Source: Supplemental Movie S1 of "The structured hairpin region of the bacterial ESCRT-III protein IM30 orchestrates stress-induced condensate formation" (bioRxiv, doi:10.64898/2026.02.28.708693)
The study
The authors work on IM30, a membrane-remodelling protein of the cyanobacterium Synechocystis sp. PCC 6803. They study how it assembles in living bacteria and as purified protein, and test the effects of stress, pH, salt, crowding agent and removal of parts of the protein.

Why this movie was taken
It belongs to the test-tube experiments on acidic pH. There are no cells in the field. The sample is IM30*, a variant with four amino acids replaced in helix α4 so that it no longer builds large ordered complexes; it was made in E. coli and purified. It is in 10 mM HEPES and 10 mM phosphate at pH 5.5. The authors call the protein assemblies in this sample condensates. Imaging is differential interference contrast (DIC): a single grey panel, no fluorescent label, with light and dark shading that comes from the optics. The printed clock runs from 55.03 to 65.00 s over 96 frames, about 0.1 s apart; its zero point is not stated. Scale bar 10 µm.

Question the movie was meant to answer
How do the protein assemblies formed at this pH look and behave over time, and what does this say about their material state?

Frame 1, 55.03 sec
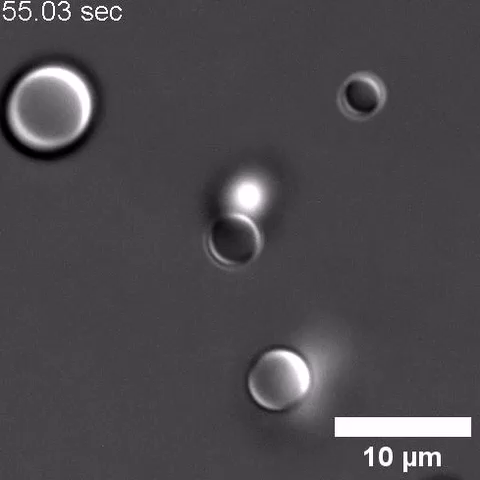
IM30 (Vipp1) is a cyanobacterial ESCRT-III protein that helps maintain thylakoid membranes. In other work, the wild-type protein builds large rings and rods, and in cells it gathers into puncta under stress. The IM30* variant cannot build those ordered complexes, so what it forms here must depend on weaker contacts between monomers or small oligomers. These probably involve helices α0 and α4–7, which were unstructured in a similar non-assembling variant (PMC11520248). At pH 5.5, protonation of acidic side chains probably lowers the protein's net negative charge and lets molecules attract one another; acid also exposes more hydrophobic surface on wild-type IM30 (PMC7350238). With no membrane, cell or listed crowding agent present, the protein seems able to separate into a dense phase by itself. The movie tests whether that phase is liquid: liquid drops should fuse and round up again, whereas solid aggregates would stick together and keep their shapes.

IM30* has already condensed into smooth, round bodies about 3 to 6 µm across, far larger than any single IM30 complex. Their circular outlines suggest that surface tension shapes them, as in a liquid, but a drop that has since hardened could look the same. The condensates lie at different depths, which explains their dark or bright interiors and the blurred neighbours. Two such neighbours overlap the central and lower drops in projection, so contact cannot yet be judged, and no fusion is visible.

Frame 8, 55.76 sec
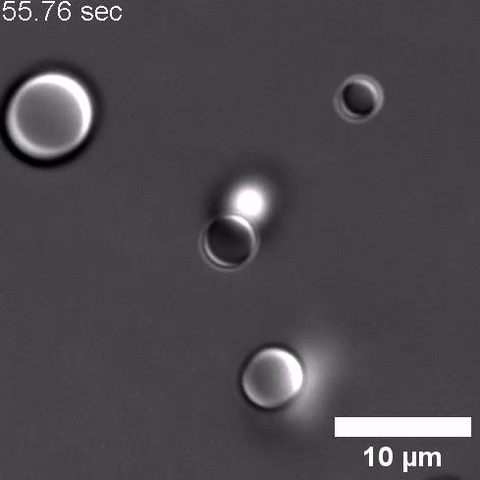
The IM30* condensates are wandering separately through the buffer as suspended bodies. In 0.7 s the largest shifts about 0.6 µm in one direction, while the lower drop moves about 0.5 µm roughly at right angles to it, and the smallest moves only about 0.3 µm. Steps of this size fit Brownian motion of micrometre spheres in a watery medium, perhaps with some local flow; stage drift alone would carry them all together. The dense phase is therefore made of discrete bodies, neither fixed to the glass nor linked in a gel network.

The central drop and its out-of-focus neighbour also move differently, bringing their centres slightly closer in projection. That argues against a fixed, rigid pair, although two drops could still roll around each other, and their depth difference leaves contact unproven. All outlines stay round and no drops fuse, so drifting shows mobility of whole condensates but not whether their interior is liquid.

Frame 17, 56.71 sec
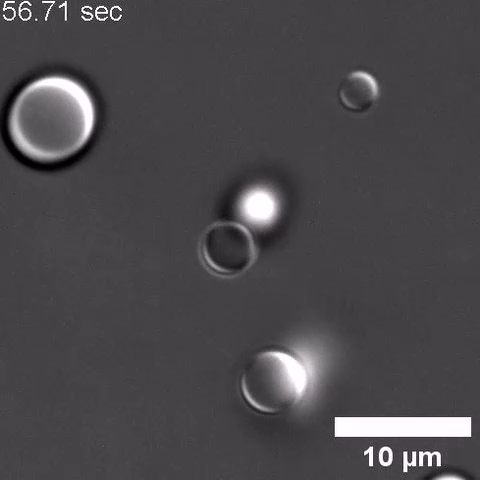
The IM30* condensates are still wandering as separate bodies, and the central pair now argues against adhesion. The central drop and its out-of-focus neighbour, which had come slightly closer, move apart from about 3.2 to 3.9 µm between centres in projection, and the line joining them turns. They separate without a bridge or any distortion of the central drop's outline, so they were probably passing at different depths. Without confirmed contact, their failure to fuse does not count against a liquid interior.

The drops also move vertically: the smallest comes closer to focus, so its apparent shrinkage is optical rather than loss of protein. It shifts about 0.5 µm sideways and the largest only about 0.2 µm, reversing the earlier order, as random Brownian steps would allow. The lower drop and its blurred neighbour still overlap, but its brighter side probably reflects superimposed optical signal, not mixing. Another condensate is drifting into the field beside the scale bar.

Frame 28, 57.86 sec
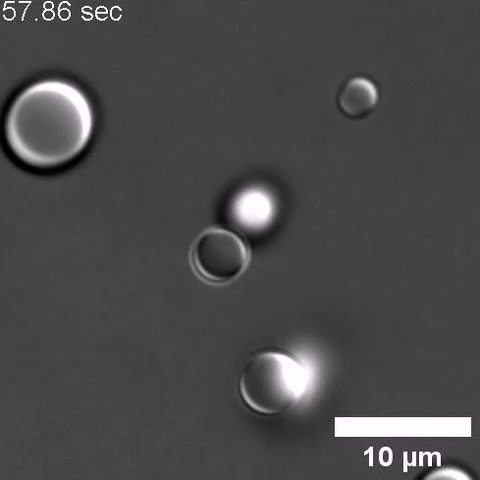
The IM30* condensates still move independently, and the lower pair is now the closest approach to a fusion test. The blurred neighbour's signal sharpens and brightens across the lower drop's flank, so it is probably moving vertically toward the focal plane. Sideways, both members move only a few tenths of a micrometre, which means the growing overlap is mostly a change of depth and not one drop sliding over the other. The visible part of the lower drop's outline stays circular, without a neck or flattening. This is overlap in projection, with neither contact nor fusion shown.

The central pair keeps separating, from about 3.9 to 4.3 µm between centres, which further weakens the case for adhesion. The central drop's double outline widens slightly, probably through defocus rather than formation of a shell. The smallest condensate briefly brightens inside and then returns close to its earlier look, as expected for bobbing through focus. Over about a second, then, the drops show no growth or coarsening, and whether their interior is liquid remains untested.

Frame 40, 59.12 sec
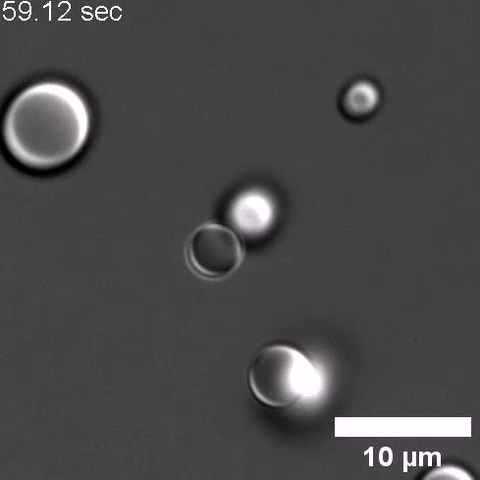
The IM30* condensates are still diffusing without coalescing. Over 1.3 s they make sideways steps of about 0.2 to 0.8 µm, within the range expected for spheres this size in a watery buffer. The lower drop moves farthest, and its offset from the blurred neighbour shrinks from roughly 2.6 to 2.1 µm. That is less than the sum of their radii, so two intact spheres must be stacked at different depths. The neighbour's signal grows more compact as it probably nears focus, so a real encounter may follow, but the lower drop's visible rim stays circular, without a neck.

The central pair closes again, from about 4.3 to 3.9 µm, while the central drop's rim stays smooth. The earlier separation was therefore part of a back-and-forth wander, and argues less strongly against loose contact than I suggested. The smallest drop brightens within about 0.4 s and stays bright, probably after a vertical move. Whether the dense phase is liquid inside remains open.

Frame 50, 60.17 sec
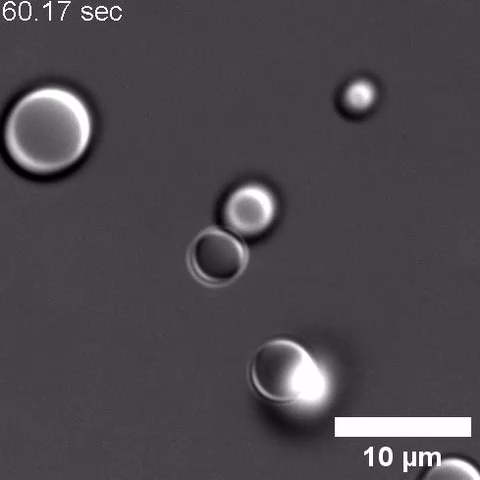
The IM30* condensates remain separate, and both close pairs now turn while their members stay near one another. In the central pair, the centres stay about 4 µm apart in projection as the joining line turns by roughly 10°. That spacing is close to the sum of the two radii, so this could be a loosely touching pair rolling over each other, or just two drops diffusing nearby. The neighbour develops a sharper rim and a grey interior as it probably moves toward focus, while the central drop keeps its different, double outline, so a depth gap remains possible.

The lower drop shifts about 0.5 µm, widening its offset from the neighbour from about 2.1 to 2.3 µm, so the approach I anticipated did not become a fusion. The straighter edge leading into the neighbour's signal could suggest a bridge, but superimposed signal from another depth probably explains it. One second without merging cannot distinguish separated liquid drops, slow-fusing viscous drops and solids.

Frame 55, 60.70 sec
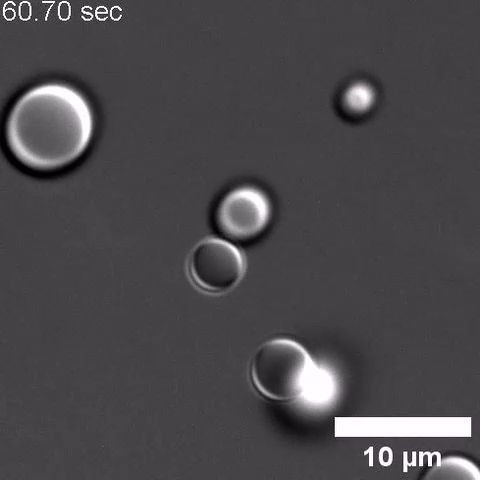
The two IM30* condensates in the lower pair are parting, which favours passage at different depths over coalescence. The lower drop hardly moves while its blurred neighbour travels about 0.7 µm, widening their offset from roughly 2.3 to 3.0 µm in half a second. More of the lower drop's rim is uncovered, still curved, and a shallow notch replaces much of the straight edge that could have suggested a bridge. Superimposed signal is now the better explanation, although overlap still hides part of the rim. Liquid drops joined by a growing neck should draw together, not spread apart.

The central pair behaves differently: both members shift about 0.5 to 0.6 µm in a broadly shared direction and stay a little over 4 µm apart as their joining line turns slightly. Loose contact, hydrodynamic coupling or local flow could each explain this. Neither drop visibly deforms, so their internal fluidity remains untested.

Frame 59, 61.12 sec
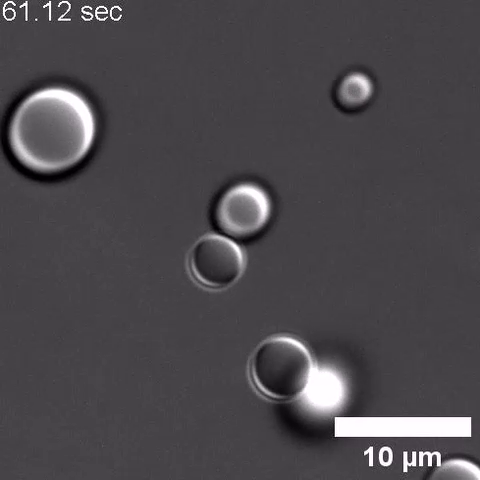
The lower IM30* condensates keep parting, and the uncovered drop shows no sign of having fused or torn away from its neighbour. The blurred neighbour moves roughly 0.6 µm while the lower drop barely shifts, so their offset grows from about 3.0 to 3.6 µm. As the overlap clears, the lower drop's rim appears as a nearly complete circle and its interior darkens on the neighbour's side. This strengthens the reading that the straight edge and brighter flank were superimposed signal. A brief touch without fusion is still possible, because some overlap remains.

The central pair stays about 4.3 to 4.4 µm apart and again shifts together, by only 0.2 to 0.3 µm, while the largest condensate drifts roughly the opposite way. Uniform stage drift cannot explain that, but local flow or loose contact could. The smallest takes the longest step of these, about 0.6 µm, as its lower drag would favour. No drop has deformed, so fluidity inside remains untested.

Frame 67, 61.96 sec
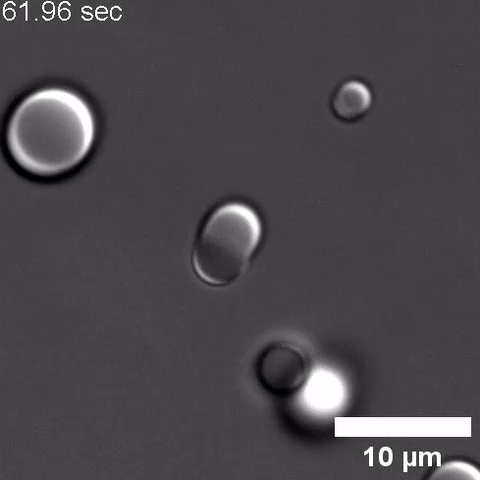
The two central IM30* condensates coalesce, giving the first direct evidence that their dense phase flows. They draw from about 4.3 to 4.0 µm apart, close to the sum of their radii. From about 61.4 s the central drop's rim loses its bright edge where it faces the neighbour and both outlines sharpen, so they are probably closing a depth gap and coming into contact; their outlines still curve separately at 61.64 s. By 61.75 s a straight junction about 2.7 µm wide spans a notched waist, by 61.85 s the neck is roughly 3 µm wide, and 0.1 s later the waist has nearly filled, leaving a capsule about 6.5 µm long. Projection alone would not erase the facing rims and produce one shared, smoothing outline.

Surface tension is probably pulling protein into the neck while viscosity slows it, with the last film of buffer draining first. Weak contacts between IM30* molecules must therefore break and re-form within fractions of a second. The lingering shading across the body may reflect its tilt, and without a label mixing cannot be tracked.

The lower drop's apparent shrinkage is probably defocus, because the halo around it spreads as its dark core narrows; its neighbour remains unfused. Full relaxation of the capsule should give a sphere about 5 µm across.

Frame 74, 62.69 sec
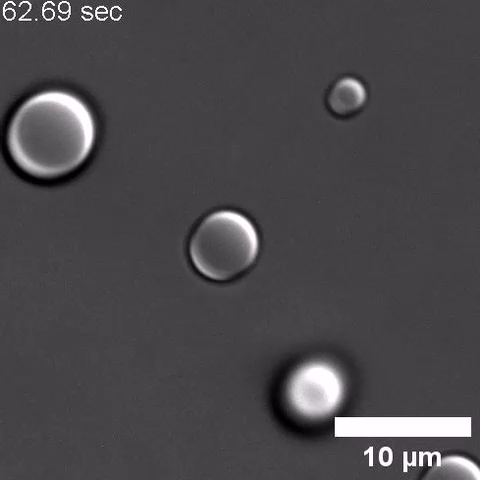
The merged central IM30* drop has rounded up, so its surface tension drives flow through the whole body. The waist fills within 0.1 s. The elongated drop then falls from about 1.4 times as long as wide at 62.06 s to roughly 1.2 at 62.38 s. By now it is as round as the largest condensate, which has taken part in no fusion. Its diameter of about 5 µm matches the volume of two 4 µm drops. The elongation decays with a time constant of about 0.25 s. For two equal viscous drops of this size (relation in PMC8514506), that suggests a viscosity-to-surface-tension ratio near 0.06 s/µm: a fluid with fast-exchanging contacts, not a solid or a slowly relaxing gel.

The lower drop probably leaves the focal depth instead of coalescing with its neighbour. It fades in place and is gone by 62.38 s, while its faint halo keeps spreading outward, as defocus predicts. No neck or stretched body links the pair. The neighbour's image widens gradually as its interior greys, without the sudden gain expected from taking in a drop of this size, so it is probably nearing focus. Its drift of about 0.5 µm toward the lost drop is no larger than its earlier wandering. The rapid exit seems too fast for diffusion alone, so vertical flow or sinking may help, and an oblique fusion through the depth cannot be fully excluded.

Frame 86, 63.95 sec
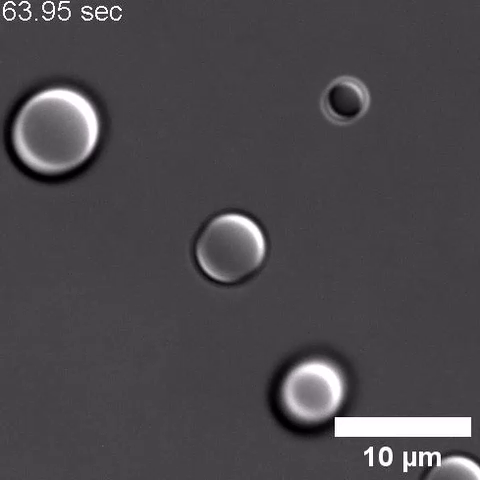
The coalesced central IM30* drop has reached its resting shape. Over 1.3 s it keeps a diameter of about 5 µm while wandering roughly 0.5 µm, with no further rounding or splitting. The fused protein is therefore one stable liquid body, with surface tension holding it near-spherical. The slight flattening of its rim on two opposite sides falls where DIC contrast is weakest and does not change. The largest, unfused condensate measures equally out of round, so the flattening is probably optical rather than an arrested remnant of the neck.

The remaining lower condensate resolves into a single round body about 4.5 µm across, with a smooth rim and grey interior, as it moves toward focus. Its image widens slowly and steadily, unlike the quick rounding of the central pair, so the change reflects depth more than added protein. The drop that faded beside it has not reappeared, but that alone cannot tell departure in depth from coalescence.

The smallest drop's interior turns dark inside a double rim within about 0.4 s, while its position shifts only 0.3 µm. It has probably moved vertically, rather than forming a cavity or shell.

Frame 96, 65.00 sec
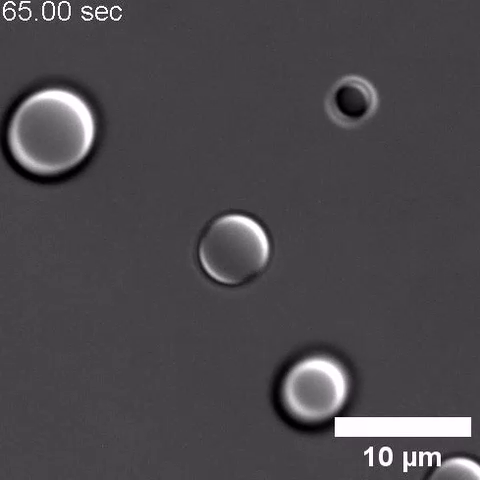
The IM30\* condensates stay separate and keep their sizes, so this last second brings no new fusion. The merged central drop holds its diameter of about 5 µm more than two seconds after rounding up, and the lower one stays a single round body with no second drop reappearing beside it. Sideways shifts are only about 0.2 to 0.5 µm, largest for the smallest drop, as Brownian motion would allow. That drop's dark core narrows while its outer ring widens, probably through further defocus.

The clear central fusion and rapid rounding show that protein unable to build ordered IM30 complexes can still form a liquid at pH 5.5, probably held by weak, short-lived contacts. Between collisions, exchange of protein among drops is too slow to change their sizes visibly. The movie shows flow on a sub-second scale, but cannot show internal mixing, hardening over longer times, or whether similar liquid condensates form in cells.

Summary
IM30\* cannot build large ordered complexes, yet at pH 5.5 it separates from buffer into smooth drops about 3 to 6 µm across. Weak contacts, probably favoured by protonation of acidic side chains, would hold the dense phase together while letting molecules rearrange.

From 55.03 to 61.64 s the condensates wander separately, as expected from Brownian motion, perhaps with some flow. The central pair hovers about 4 µm apart, then coalesces. By 61.75 s a straight junction joins the drops, at 61.96 s they form a short capsule, and by 62.69 s surface tension has rounded them into one drop about 5 µm across, matching their combined volume. It stays round until 65.00 s.

In the lower pair, the members part from about 60.2 s, and then one drop fades in place and is gone by 62.38 s. It probably left the focal depth: its halo spreads as it fades, no neck forms, and its neighbour shows no sudden growth. The largest and smallest drops take part in no fusion.

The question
The movie answers the question partly: clearly for flow and shape, less so for the full material state. The condensates are discrete, mobile and round, and the central pair behaves as a liquid. The drops are separate at 60.70 s, joined at 61.75 s, about 1.2 times as long as wide at 62.38 s, and from 62.69 to 65.00 s as round as a drop that never fused. Solid aggregates would have kept a joined, two-lobed shape.

The evidence is one clear fusion in ten seconds. It does not show internal mixing, later hardening, elasticity on shorter time scales, or dependence on pH, since no other condition appears. The lower pair should not be counted as a second fusion.

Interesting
1. The central drops stay near contact for over a second, partly moving together, then join within about 0.3 s of the first change at their facing rims. A draining buffer film or charged surface could delay fusion. A depth gap could too, and both outlines sharpen just before joining, which slightly favours it. Confidence is low. Bring drops together with optical tweezers at different salt concentrations and time the delay.

2. Elongation decays with a time constant of about 0.25 s after two roughly 4 µm drops fuse, giving a viscosity-to-surface-tension ratio near 0.06 s/µm if they behave as simple viscous liquids. Other condensates depart from that model because shear stress relaxes at a finite rate (PMC8514506), so the ratio is an estimate. Confidence is moderate, from one event. Measure many fusions against drop size, with FRAP and microrheology, including aged drops and IM30 truncations.

3. The lost lower drop goes from a crisp outline to nothing in about 1.3 s, whereas diffusion at the sideways rates seen here would carry it only about half a micrometre in depth. Its halo spreads from about 61.1 s, while the pair is parting, and at matched focus its neighbour is no larger afterwards relative to the other drops. Vertical flow or sinking could carry it off, or it may have spread on a surface; oblique fusion is less likely. Confidence is moderate that it did not fuse and low for the cause. Fast three-dimensional imaging of labelled protein would decide.

